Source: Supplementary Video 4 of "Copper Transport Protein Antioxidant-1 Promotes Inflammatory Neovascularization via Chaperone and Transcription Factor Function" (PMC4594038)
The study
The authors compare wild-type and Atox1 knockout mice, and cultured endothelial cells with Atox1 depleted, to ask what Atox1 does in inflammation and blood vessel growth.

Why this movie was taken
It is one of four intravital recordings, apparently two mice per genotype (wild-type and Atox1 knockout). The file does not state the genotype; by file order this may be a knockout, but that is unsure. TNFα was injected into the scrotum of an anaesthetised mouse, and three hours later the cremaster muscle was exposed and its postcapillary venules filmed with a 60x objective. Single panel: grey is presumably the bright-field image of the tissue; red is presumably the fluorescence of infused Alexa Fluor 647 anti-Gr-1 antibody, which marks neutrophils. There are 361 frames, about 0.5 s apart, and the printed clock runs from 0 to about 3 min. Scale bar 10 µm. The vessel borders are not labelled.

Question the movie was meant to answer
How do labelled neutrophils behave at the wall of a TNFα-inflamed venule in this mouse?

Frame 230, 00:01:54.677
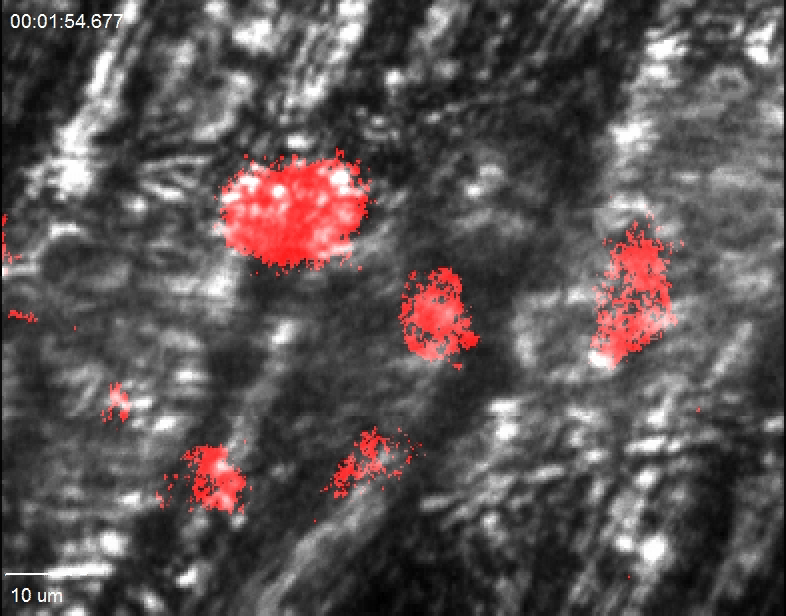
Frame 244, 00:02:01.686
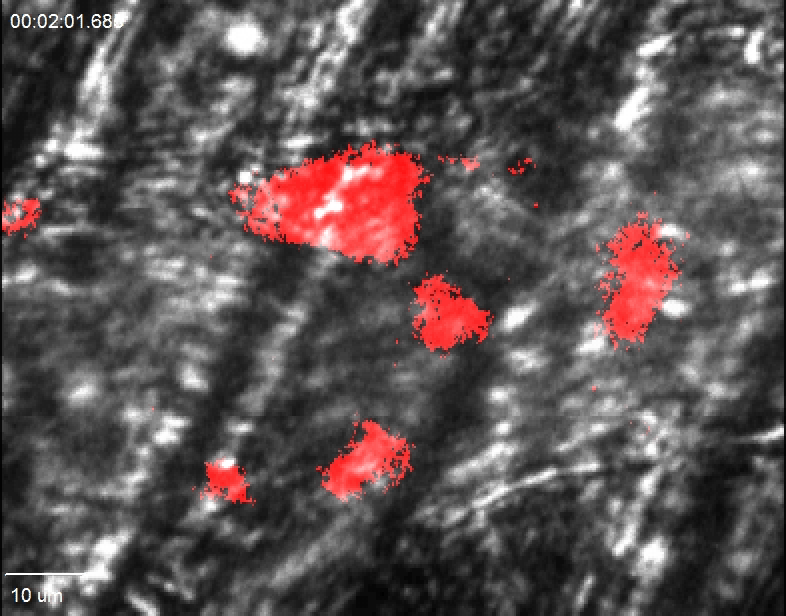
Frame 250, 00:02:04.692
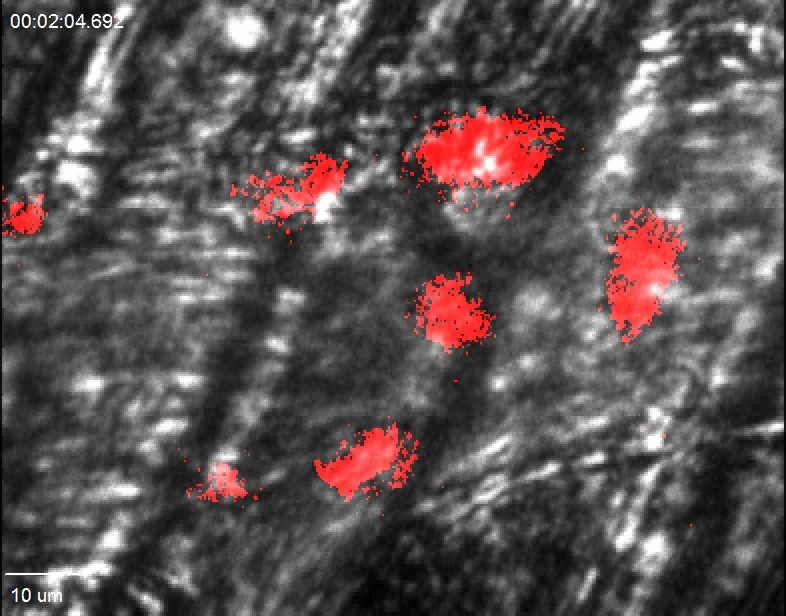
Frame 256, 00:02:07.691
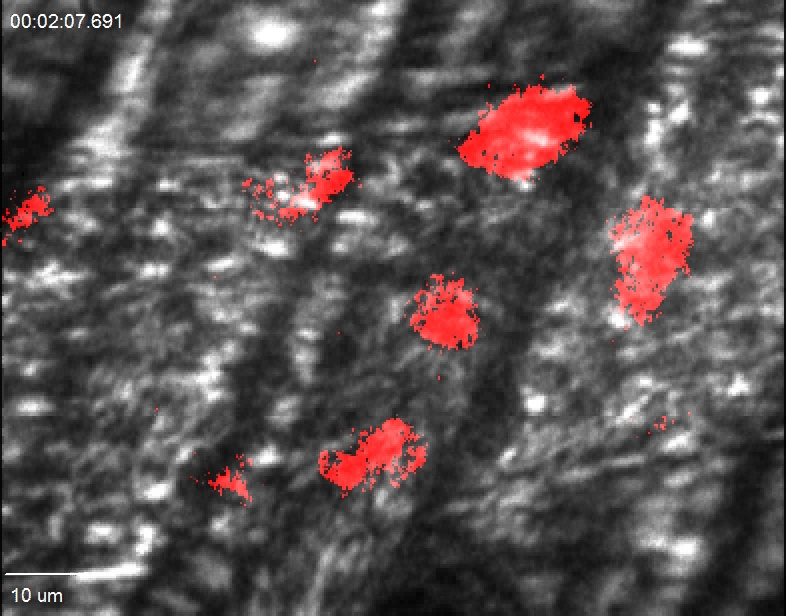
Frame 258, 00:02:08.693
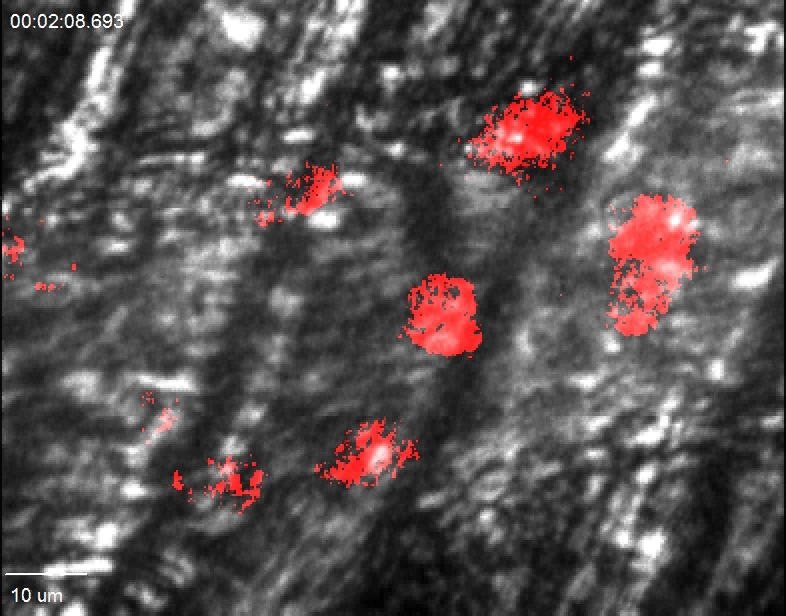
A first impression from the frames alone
Gr-1 specks and a projection lie ahead of the upstream neutrophil before it jumps onto that place. Seen: small Gr-1 specks lie several micrometres ahead of the cell at frames 237 and 244, a narrow nub reaches toward them at 247, and by 250 the whole body covers that area. Established: rolling neutrophils can throw long membrane slings ahead of themselves, and adherent cells can leave membrane remnants. Inference: the specks may be a thin forward attachment that caught the cell or pulled it forward when its rear bonds failed, or residue or the rim of the neutrophil that faded there. Either would make the landing site pre-marked rather than random.

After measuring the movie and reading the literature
Faint label lies ahead of a slipping neutrophil
In one movie, small stationary spots of neutrophil label appeared ahead of one wall-bound neutrophil in an inflamed mouse venule for several seconds before it jumped about 9 µm onto them, and the same cell had label ahead of it before an earlier advance; this is most likely the cell's own thin front or another neutrophil's faint rim, and whether it guided the jump is untested.

What could not be tested comes first. The red layer is a thresholded overlay, so a faint thread joining cell and specks cannot be sought. Specks also failed as a general predictor: in Video 3, 0 of 49 speckled places 15-40 pixels from a large cell were later covered, and 1 of 37 nearer ones; Video 2 gave 0 of 26 in all; Video 1 is swamped by rolling traffic. The claim is therefore about one cell and two advances.

Within that limit the observation holds. A neutrophil at an inflamed venule wall creeps at about 1 µm/s and then jumps about 9 µm in one frame. From about frame 234 two groups of red pixels sit ahead of it at fixed positions, the nearer in 10 of 10 frames 236-245, the farther in 8 of 10. The farther ranks first of 878 cell-free boxes. In frames 242-248 the upper front corner extends to the nearer speck, farther than the lower front does. The body lands over both, along its lower and rear margin. No thread reaches the farther one.

What are they? Simple residue is weakened. A neutrophil faded here, leaving a round ghost and a broken rim, but the site was almost blank in frames 206-230 and reddened only as the upstream cell extended. A reappearing rim remains a serious rival, since both specks lie on the ghost's upper shoulders. Slings are sub-resolution threads of fast rollers, a poor match. The cell's own thin front fits best, at a little under even odds: before its earlier advance, away from the ghost, the same cell had specks ahead that filled into a lobe its body then entered. Against this, some specks also lay ahead in frames 101-112 without a comparable slip.

Seen: specks, nub, jump, and a piece left behind. Untested: ownership of the specks, rear-bond failure, and whether any contact caught, pulled or aimed the cell. The wedge may even be two overlapping neutrophils.

The paper counts adhesion, rolling and detachment and does not describe this. Its Figure 4 identifies Video 3 as wild type and Video 1's vessel as knockout, so this recording is probably wild type.

Verdict: real, modest, most likely ordinary; a 'pre-marked landing site' is unproven. Unthresholded frames 228-250 would help decide.

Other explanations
1) Rim of the faded neutrophil, reappearing: about 0.33. For: a lobe faded here in frames 180-205, leaving a round bright-field ghost about 10 µm wide and a broken red rim; specks lie about 50 px from its centre on both upper shoulders; faint neutrophils in these movies show as broken rims. Against: the speck-1 site was nearly blank in frames 206-230 (0.0-0.6%), so simple persistence is disfavoured; ghost centre and lower rim stay near 0%; no ghost at the first advance. A focus change or contact could rescue it.

2) Sling or tether: about 0.07. For: roughly collinear beads within 10-15 µm ahead, then a jump. Against: slings are 110-200 nm wide and come from broken rear tethers of fast rollers; this cell was creeping at about 1 µm/s and no thread is resolved.

3) Out-of-focus glow added by the approaching cell: about 0.07. Against: the ghost rim nearest the lower front stays dark and the farther speck 2 rises too.

4) Pixel noise or registration error: under 0.05. Against: ranking against 878 boxes, stable positions.

5) The wedge is two overlapping neutrophils and only the front one slips: compatible with 1-3 and not excluded; the piece left behind later looks compact and cell-like.

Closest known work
Nearest opened: PMC4928115: mouse neutrophils rolling on P-selectin; tether breaks give microjumps, 15% of broken tethers become slings landing ahead. Same: neutrophil material ahead of a cell, and jumps. Differs: flow chamber, membrane dye, fast rollers, resolved threads.

PMC8230032 (opened): review; slings up to 22 µm ahead, 110-200 nm wide and hard to image in vivo; tether jumps about 2 µm against about 9 µm here; broken tethers leave neutrophil fragments.

PMC10431918 (opened): extravasating neutrophils elongate with delayed uropod detachment, citing Hyun 2012. Same: front ahead, rear held. Differs: no specks ahead, outer vessel wall.

PMC5614560, PMC10553818 (not opened): pseudopods of neutrophil-like cells. PMC13694715 (not opened): uropod de-adhesion.

Left as new: only one in vivo example of patchy Gr-1 signal ahead of a creeping neutrophil before a slip, with no mechanism.

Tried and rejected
Noise: rejected by ranking against 878 boxes. Drift or sheared frames: frames registered; those displaced sideways by 7 px or more (e.g. 233, 241, 256) dropped from averages. Duplicate frames: none (minimum inter-frame difference 18 grey levels). Continuous residue: near-blank interval 206-230. Pure glow: nearest lower rim dark. Raw-intensity search for a thread: impossible.

Specks as a general predictor of landing: not upheld. Main movie near 3 of 15 against 32 of 1178, far 9 of 37 against 22 of 3880, but these hits are mostly the two advances of this one cell in overlapping windows; the other 3 movies gave no clear excess.

Not done: a systematic count of all slips by all cells with and without prior specks. Not used from a check: the 'below' sector after frame 233 (neighbouring neutrophil) and frames 125-136 (the tracked object jumps between cells).

